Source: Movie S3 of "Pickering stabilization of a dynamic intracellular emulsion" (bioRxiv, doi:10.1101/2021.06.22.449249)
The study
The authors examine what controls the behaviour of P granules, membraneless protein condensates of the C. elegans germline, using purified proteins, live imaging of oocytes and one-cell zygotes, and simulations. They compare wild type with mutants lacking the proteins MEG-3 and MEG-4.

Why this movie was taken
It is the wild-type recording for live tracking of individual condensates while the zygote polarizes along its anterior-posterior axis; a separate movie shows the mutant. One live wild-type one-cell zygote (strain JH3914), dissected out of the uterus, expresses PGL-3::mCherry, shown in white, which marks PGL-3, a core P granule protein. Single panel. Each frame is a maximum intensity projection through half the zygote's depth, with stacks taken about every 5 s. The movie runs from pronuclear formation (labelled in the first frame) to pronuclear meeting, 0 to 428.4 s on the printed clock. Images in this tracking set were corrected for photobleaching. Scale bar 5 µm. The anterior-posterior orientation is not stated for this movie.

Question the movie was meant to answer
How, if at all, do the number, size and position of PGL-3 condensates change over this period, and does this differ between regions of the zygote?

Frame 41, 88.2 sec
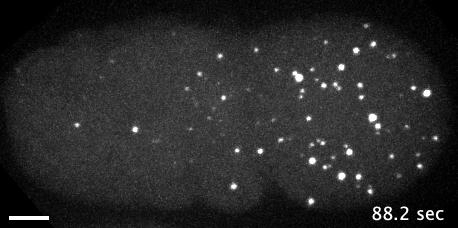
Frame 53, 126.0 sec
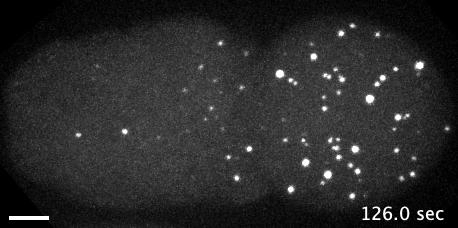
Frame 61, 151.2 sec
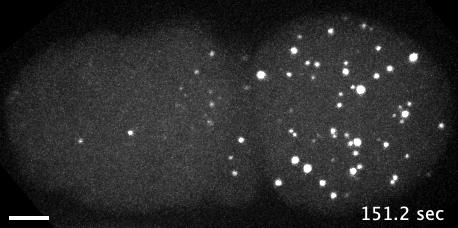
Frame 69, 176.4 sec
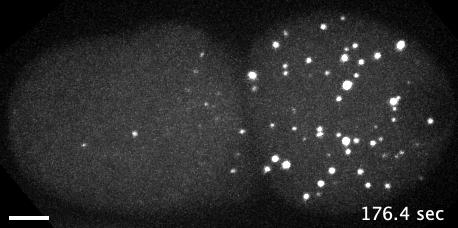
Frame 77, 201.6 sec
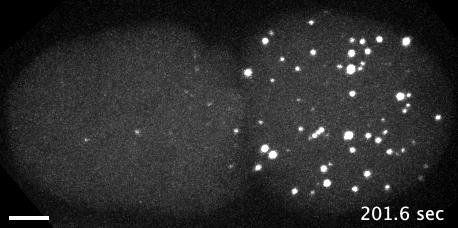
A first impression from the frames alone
Small posterior granules catch up with large ones: growth without coarsening. Frames: many small posterior granules brighten and enlarge while lying near larger ones, the brightest change little, and the number rises instead of falling. Established: condensates limited only by surface tension should coarsen, with small ones feeding large ones or fusing. Inference: the cytoplasm is probably supersaturated enough, or the interfaces slow enough at exchange, to suppress Ostwald ripening. Display saturation could hide growth of the largest granules.

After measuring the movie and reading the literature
Small germ granules grow alongside bigger ones
In one worm zygote, 34 of 37 cleanly tracked germ granules in the rear half grew whether they started small or large, and small ones near bigger ones were not eaten by them; this is the source paper's own plotted result, and the largest granules grew too, in one case by fusing.

P granules are liquid protein droplets that mark the future germline. The first reader saw small posterior granules grow beside larger ones and inferred that coarsening, in which big droplets feed on small ones, is suppressed.

First, what failed. The brightest granules do not stay still: the top five posterior fluxes roughly double, which the saturated display hides. Sizes do not converge: the relative spread of radii stays at 0.25-0.28. Smaller granules do show steeper radius gains, but the barely growing mutant shows the same trend, so it may be largely measurement error. Nor is coarsening wholly absent: two larger granules merge into one round granule between 265 and 283 s and stay merged, as already described for these granules.

What holds is the core. With a sizing method that tolerates clipped pixels, tested on simulated spheres, 34 of 37 cleanly tracked posterior granules grew, or 60 of 68 with rougher tracks included. Posterior signal rose from 177k to 594k while spots rose from 65 to 95. Small granules within 2 um of one at least twice as large grew in 30 of 37 short windows, against 44 of 65 farther away, so nearness to a large granule did not make them shrink. Distance is in projection, and 50 of 207 windows of all sizes did not grow.

The posterior gain exceeds all that the anterior granules held at the start, about 102k, so another pool, probably dilute protein, must feed it. Supersaturation is the simplest reading. That MEG-3 clusters keep surface tension low is the authors' inference from purified proteins, genetics and simulation; this movie does not test it. In the one mutant movie, 5 of 15 clean posterior tracks grew. The first reader's 'slow interfaces' is half right: the authors assume conversion-limited exchange, but faster in wild type than in the mutant.

The finding belongs to the source paper, which tracked this movie, plotted growth rate against radius, and stated that growth did not correlate with initial size. It shows the mutant's larger condensates at the earlier stage, posterior MEG-3 enrichment, and simulated coarsening when the stabiliser is removed. My rates agree in sign and order.

Little is left as new. A hint of diffusion-limited growth (exponent -0.9, 95% -2.0 to 0.6) is undecided and weakened by the mutant control. All of this is one wild-type zygote, a half-depth projection and a clipped display. Interest is low.

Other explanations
1. Display saturation makes large granules look static. Shown for the 'brightest change little' clause. It does not explain small-granule growth: 8 of 9 mostly unsaturated tracks grew. As the whole explanation, 5%.

2. Regression to the mean or drift in depth. For the size trend this is likely (60%), since the same trend appears in the mutant and the dependence on whole-track median size is weak (rho -0.26, p 0.12). As the cause of growth itself, 5%: drift should fade as many tracks as it brightens, and 34 of 37 grew.

3. Bleach correction raises everything. Against: anterior granules fade in the same frames (7 of 7 clean tracks) and the background stays at 52-61. 2%.

4. Growth by repeated small fusions. One clear fusion, several unresolved contacts; number rises. As main cause, 5%.

5. Diffusion-limited growth (dr/dt ~ 1/r). The exponent, -0.9 with 95% -2.0 to 0.6, allows it and also allows size-independent growth. The mutant control removes most of its support. 10% as a refinement.

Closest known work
Nearest: the source preprint 10.1101/2021.06.22.449249 (opened): same movie, same measurement, same conclusion, with Pickering stabilisation plus kinase-driven exchange as the mechanism. Left as new: nothing firm; only a 2D neighbour-distance count (30 of 37 windows) that I did not see reported there.

PMC4296509 (opened in part; 2014): posterior granules 'continue to grow and fuse to form large granules', a typical fusion taking 25 s; covers the fusion seen here.

PMC8758715 (opened in part): commentary on the published version; MEG clusters stabilise many small condensates.

PMC5262379 (opened in part): posterior assembly from RNA-driven MEG-3 condensation; the passages read do not test ripening by size.

PMC12107180 (abstract only): MEX-5 shifts the PGL-3/RNA phase boundary in vitro.

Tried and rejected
First detector and tracker: saturated granules counted twice, giving a false result that large granules do not grow; replaced. One combined run printed nothing and left the mutant unprocessed; rerun. Raw summed intensity rejected because clipping flattens it. Whole-track neighbour test had only 4 close tracks, one shrinking; replaced by windows. The idea that smaller granules truly grow faster was dropped after the mutant showed the same trend. Other apparent contacts could not be told from overlap in projection, so no fusion rate is given.

